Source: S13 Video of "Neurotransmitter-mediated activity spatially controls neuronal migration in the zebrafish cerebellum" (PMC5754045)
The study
The authors film tegmental hindbrain nuclei neurons (THNs) in living, sedated zebrafish embryos and test whether neurotransmitter signalling and membrane polarization affect their migration. THNs arise at the upper rhombic lip of the cerebellum, reach the midbrain-hindbrain boundary (MHB) and follow it ventrally.

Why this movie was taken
It is part of a drug assay testing two receptor blockers alone and combined. Embryos (atoh1a:KalTA/4xUAS-GFP, mounted laterally at about 27-34 hpf) express GFP in THNs, shown in grey. Three panels, from embryos recorded separately: left, CNQX (AMPA glutamate receptor blocker, 20 µM); middle, CNQX plus hexamethonium; right, hexamethonium (nicotinic acetylcholine receptor blocker, 500 µM). There is no untreated panel. Coloured dots were added to label individual cells. Confocal stacks (5 µm steps) were taken every 10 min; the clock (h:min) runs from 00:00 to 03:50. Scale bar 25 µm. Anatomy and orientation are not labelled in the frames.

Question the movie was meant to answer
How do the labelled neurons move under each blocker and under both together, and does this depend on where along the MHB they are?

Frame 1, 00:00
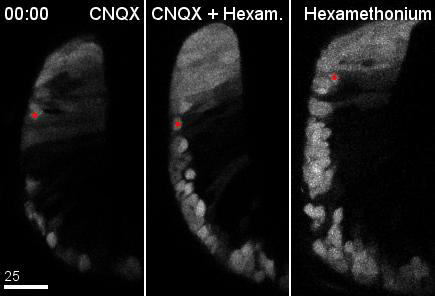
The GFP-filled cells belong to the atoh1a lineage. In this lineage newborn THNs first cross the cerebellum from the upper rhombic lip (URL) to the MHB and then turn ventrally along it [PMC6132429]. With dorsal up, the curved outer edge carrying a file of rounded somata is most likely the MHB. The URL probably lies along the straight edge opposite it. The dense mass at the dorsal end would then be labelled cerebellum spanning both, not the lip alone. The faint streaks running inward from the MHB are perhaps THNs still crossing and tethered to the URL, or neuroepithelial cells.

The experiment asks whether the neurons need transmitter input to move. AMPA and nicotinic receptors both pass depolarizing current. In other migrating neurons, such as cerebellar granule cells, receptor activation and calcium transients tune soma movement, often before mature synapses exist. Blocking each receptor, then both, tests whether the two inputs are separately needed or can substitute for each other.

At 00:00 all three streams are already populated, so many cells reached the MHB before filming. One marked cell per embryo sits near the dorsal end of this ventral route. The CNQX stream is sparse, with a long gap below its marked cell, whereas the hexamethonium stream is thick and crowded. These differences may reflect embryo age, GFP level or earlier drug exposure; one frame cannot separate them or reveal speed, and no untreated embryo is shown.

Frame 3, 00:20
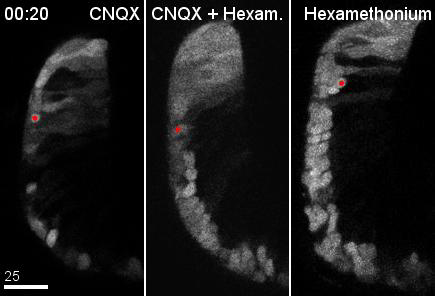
The marked THNs have barely begun to travel. Over 20 min the CNQX cell advances ventrally by about 1.5 µm and the doubly treated cell by about 3 µm, both less than a soma width. The hexamethonium cell shifts about 5 µm, partly inward from the MHB file. The doubly treated and hexamethonium cells do most of this in the first 10 min, the CNQX cell in the second. Such unevenness would fit stop-and-go soma movement, in which a leading process extends and the nucleus is then pulled forward, but steps this small could also be tissue drift, so the blockers cannot be ranked.

Farther ventrally, most somata hold their places, particularly the last clusters in the CNQX and doubly treated embryos. They may have slowed or arrived, which makes position along the MHB a factor to watch.

In the dorsal cerebellum of the hexamethonium embryo, tapering processes running inward from cells at the MHB are now clearer. They fit cells that have reached the MHB while still connected toward the URL, although neuroepithelial cells look similar and a changed focal plane could reveal them too.

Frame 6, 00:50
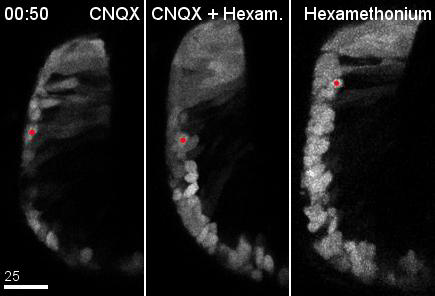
THNs on the dorsal MHB are now clearly travelling under CNQX alone and under both blockers, so neither input is strictly required at this stretch, at least at these doses. The CNQX cell pauses for about 10 min, then advances roughly 8 µm ventrally in 20 min, whereas the doubly treated cell covers about 7 µm more evenly. Ventral clusters in both embryos largely keep their places, which argues against whole-tissue drift. Residual receptor activity or other depolarizing inputs could still support movement.

The hexamethonium cell gains no ventral distance; it slips about 3 µm back toward the file, partly undoing its earlier inward shift. It still lies on the inner face of the file, so it may not have fully arrived at the MHB, or crowding may hold it back. Its stalling cannot yet be assigned to nicotinic block.

In the CNQX embryo, the isolated soma below the gap loses its rounded form and gives way to a thin column along the MHB, and within 20 min a compact soma stands at the back of the ventral cluster. It probably migrated 10-15 µm by stretching ahead and pulling its soma after, although a change in depth remains possible.

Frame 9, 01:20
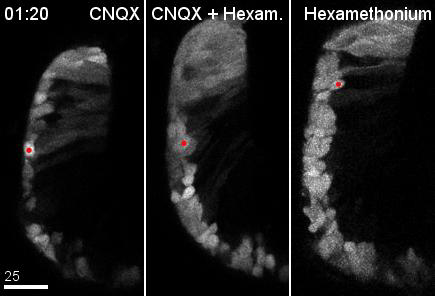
All three marked THNs make little headway along the MHB. The CNQX cell moves about 10 µm ventrally, but roughly half of that is passive. Between 01:10 and 01:20, the dorsal cerebellum and the ventral clusters shift about 5 µm the same way as the embryo moves, so the earlier argument against tissue drift does not cover this interval. Relative to the surrounding tissue, the neuron gains some 4-5 µm, slower than its last advance.

The doubly treated cell holds still for 20 min, then gains about 2 µm. The hexamethonium cell stays at the inner side of its crowded file, and the ventral clusters in both embryos keep their places. Pauses this long fit stop-and-go movement as well as a drug effect, particularly without an untreated embryo.

Ahead of the marked CNQX neuron, labelled somata appear along the MHB in the former gap, the foremost tapering ventrally, as expected of THNs led by a ventral process. Behind it, elongated somata reaching inward give way to rounder ones at the MHB edge. Newly arriving neurons may be drawing their somata onto the MHB to join the stream, but the embryo's movement could also have brought different cells into view.

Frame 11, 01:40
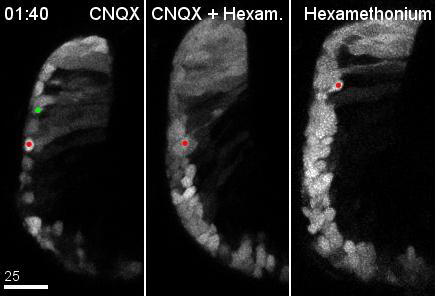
Only the CNQX neuron advances detectably. In the first 10 min its embryo springs back dorsally about 5-6 µm, dorsal cerebellum and ventral clusters included, and carries the neuron with it. That reversal supports treating part of its previous advance as passive. In the next 10 min the neuron gains about 3 µm ventrally against nearly still tissue, another pause followed by a step. Just ahead, a soma sends a thin process ventrally along the MHB at 01:30; by 01:40 separate rounded somata dot the former gap and only a short taper remains. This is the polarity of a neuron following the boundary, and crowding is unlikely to be slowing the marked cell. A second THN, newly marked about 20 µm behind, sits at the MHB end of a soma still extended inward, perhaps just joining the stream.

The doubly treated and hexamethonium neurons stay put, as do their ventral clusters. The former has now barely moved for 50 min, which may mean slowing with distance, a long pause or a drug effect. Above it, a swelling brightens on a thin inward process, possibly the soma of a THN still crossing from the URL, or one coming into focus.

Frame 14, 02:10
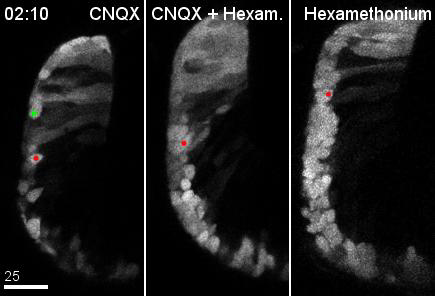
The hexamethonium neuron finally advances, so blocking nicotinic receptors does not prevent movement at this stretch. Within 10 min its soma slips about 5 µm outward into the file and 5 µm ventrally, then nearly stops; the dorsal cerebellum and ventral clusters stay still. It moves into a narrow neck in the file, which may mean that space opened for it, or simply that it has completed its arrival at the MHB and turned ventrally.

The CNQX neuron gains about 5 µm ventrally, then 3 µm, and then none, shifting some 4 µm inward instead and appearing brighter and more angular. Some of that last change may reflect depth or tissue movement. Ahead, a spindle-shaped soma has come into view with a tapering process pointing inward and dorsally. That direction leads back toward the URL, so it is probably a trailing process that the cell shortens as it settles on the MHB; it is visibly shorter by 02:10. A thin labelled process also runs along the MHB edge from these somata to the ventral cluster, probably a leading process. The second marked THN gains only about 2 µm, but its soma now lies along the MHB.

The doubly treated neuron remains stationary, now for about 80 min, beside a nearly fixed ventral stream. Distance travelled, crowding and combined block remain inseparable here.

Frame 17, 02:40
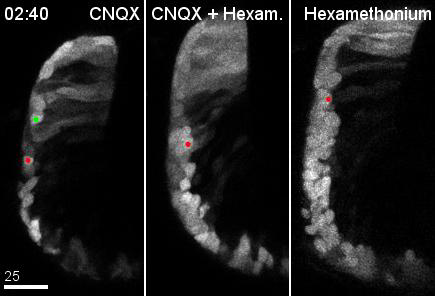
Under both single blockers the marked THNs take one brief step and then stop, while the doubly treated neuron still gains no ground along the MHB. In the first 10 min the CNQX neuron slips about 4 µm outward, undoing its inward excursion, with only about 2 µm ventral gain, then halts. The spindle-shaped soma ahead also shifts outward into the file, although the dorsal cerebellum and ventral cluster stay nearly still. Both may be realigning along the route, but local tissue movement could contribute. The second marked CNQX neuron gains about 3 µm, mostly late, narrowing its distance to the first. Farther ahead, by 02:30 an elongated soma occupies the stretch of MHB where only a thin process ran, closing the last of the gap to the ventral cluster. It probably translocated along that process, though it could have come from another depth.

The hexamethonium neuron moves about 2 µm ventrally, then barely creeps, as a rounded soma bulges inward behind it.

The doubly treated neuron drifts about 2 µm inward, and a rounded soma becomes distinct beside it. The swelling on the inward process dims close to where it was, without travelling to the file, so it more likely left focus than joined the stream. Ventral clusters in both embryos keep their places, so low mobility there is not confined to combined block.

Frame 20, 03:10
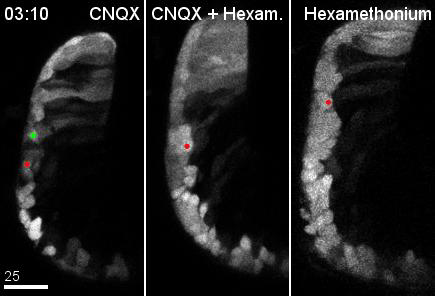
Under CNQX, the second marked THN now moves fastest, gaining about 9 µm ventrally in three similar steps while the dorsal cerebellum behind it does not follow, so this is not passive drift. The run resembles the first neuron's early advance, so hours under AMPA block have not stopped neurons on the dorsal MHB from moving. The first neuron, farther along, gains only about 2 µm. Slowing with position would explain this difference within one embryo better than drug exposure alone, although a pause is possible.

Just ahead of the second neuron, the extended soma gives way to a rounder one nearer the first. Probably this cell withdrew its soma to the MHB and moved ventrally, but a focal change could look similar.

The doubly treated neuron gains only about 1 µm and the hexamethonium neuron under 2 µm, with a slight backward slip at the end. Both remain in crowded files. Their ventral clusters hold position, while under CNQX the elongated soma behind the ventral cluster shortens and brightens more than it advances.

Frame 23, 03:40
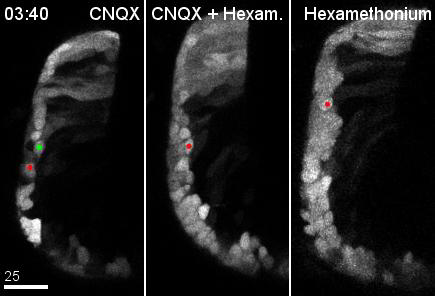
The second CNQX neuron keeps travelling, further evidence that sustained AMPA block does not stop THNs on the dorsal MHB. It gains about 7 µm ventrally, in steps that grow from 1 to 3 µm, with its front tapering ventrally at 03:20 and 03:30, as a leading process would. It also shifts inward by 3-4 µm, past a small unlabelled space, perhaps a GFP-negative cell it skirts; a small part of that shift may be tissue movement. The first neuron gains only about 2 µm and is now some 13 µm ahead, so the slower movement farther along persists.

Farther ventrally under CNQX, the elongated soma draws up against the bright ventral cluster and its rear advances about 4 µm, reopening a gap behind. A late THN thus appears to join the cluster. Beyond it, an isolated soma thins and disappears, probably by leaving the imaged depth.

The doubly treated neuron makes no ventral progress, while the packed block around it resolves into separate somata, some briefly angular with inward points; they may be loosening, or focus has changed. Ventral to it, a soma on the inner face of the stream brightens strongly and extends a fine inward process, staying in place. It may be arriving or starting an axon. The hexamethonium neuron's net 1 µm is no larger than its back-and-forth jitter, and ventral clusters in both hexamethonium-treated embryos largely hold position.

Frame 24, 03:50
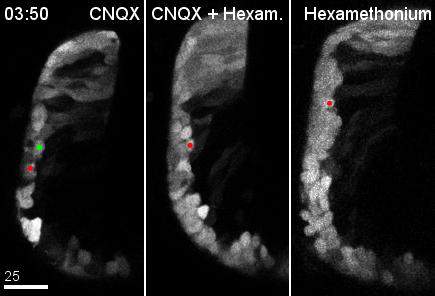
All four marked THNs are at rest in this final interval. The second CNQX neuron ends its hour-long run and holds its place, while the first gains under 1 µm. This supports stop-and-go movement, and shows that a pause under AMPA block need not mean arrest. The doubly treated and hexamethonium neurons shift by about 1 µm or less, mainly inward, within their usual jitter.

Behind the second CNQX neuron, the labelled column on the dorsal MHB separates from the mass above and resolves into oval somata. They may be the next migrants, but the streaks in the dorsal cerebellum change too, so a depth shift is at least as likely.

Over the movie, neurons on the dorsal MHB advanced under each treatment, most clearly under CNQX, while ventral clusters largely held position in all three; the exception is a CNQX soma that closed up on its cluster late. Movement therefore seems to depend on position along the MHB. With one or two marked cells per embryo, uneven crowding and no untreated embryo, the movie cannot show how much either blocker, or both together, slows or speeds them.

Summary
THNs cross the cerebellum from the upper rhombic lip (URL), join a file along the MHB and migrate ventrally. In the dorsal cerebellum, labelled cells still extend inward, probably toward the URL; farther along, most somata are compact and packed. Marked neurons moved in runs separated by pauses.

Under CNQX, the first neuron gained about 24 µm ventrally by 02:10, partly blurred by reversible tissue movement around 01:10-01:30, but only about 6 µm more by 03:50. A second neuron, marked at 01:40, gained about 19 µm between 02:10 and 03:50, then paused in the last 10 min. Under both blockers, the marked neuron gained about 9 µm by 00:50 and only about 3 µm afterwards. Under hexamethonium, it netted about 15 µm, stalling on the inner face of a crowded file before slipping into it and advancing around 01:40-01:50.

Ventral clusters stayed mostly in place throughout, particularly in the two hexamethonium-treated embryos. Under CNQX, the gap ahead of the first neuron filled, somata there showed thin processes along the MHB, and one closed up on the ventral cluster between 03:10 and 03:40.

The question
The movie answers partly. Neurons on the dorsal MHB can advance under either blocker and under both. From 02:10 to 03:50, the trailing CNQX neuron covered about three times the distance of the one ahead in the same embryo, which supports dependence on position. The doubly treated neuron's early advance and later stall, together with mostly stationary ventral clusters, fit this. The hexamethonium neuron fits less well, since it stalled dorsally.

Net travel was greatest under CNQX, but one or two marked cells, unequal starting positions and crowding prevent ranking. The study's companion movies S7 and S11 reuse the same hexamethonium and CNQX embryos beside an untreated one. Its single marked neuron barely moved in the first hour, gained about 19 µm by 02:40 and then rested for over an hour, netting about 21 µm. Long pauses and later stalls therefore do not by themselves reveal a drug effect. The captions of S7 and S11 report slower migration with hexamethonium and faster with CNQX; the single-cell distances agree in direction but cannot establish it, nor how the blockers combine. Later work from the group describes transmitters as affecting THN speed, rather than direction, in regional zones [PMC6132429].

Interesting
1. The second CNQX neuron set out from nearly the same place as the first and ran at a similar average speed (roughly 11-12 µm/h), over two hours later; the untreated companion neuron's main run was about as fast. The route may set the pace more than the age of the neuron, and drugs may act partly by changing how long cells pause. Confidence is low with three cells. Tracking many birth-dated neurons relative to tissue landmarks, scoring runs and pauses separately, would test it.

2. Gaps in the hexamethonium file close between 00:00 and 03:10, and the marked neuron makes its main advance as it enters the file. Neurons may queue behind slower ones, making crowding a cause of position-dependent speed. Confidence is low, as depth changes could also close gaps and the neuron may simply have been late to reach the MHB. Laser removal of cells ahead, or sparse labelling with a nuclear marker for all cells, would test it.

3. In the CNQX embryo, inward-extended somata give way to rounder MHB cells (01:20, 03:10), and a spindle farther ventrally shortens its inward process (02:00-02:20). Neurons may withdraw their connection toward the URL just before migrating ventrally. Confidence is low because cells leave focus. Mosaic membrane and centrosome labelling, with finer sections and shorter intervals, would follow individual cells through detachment.

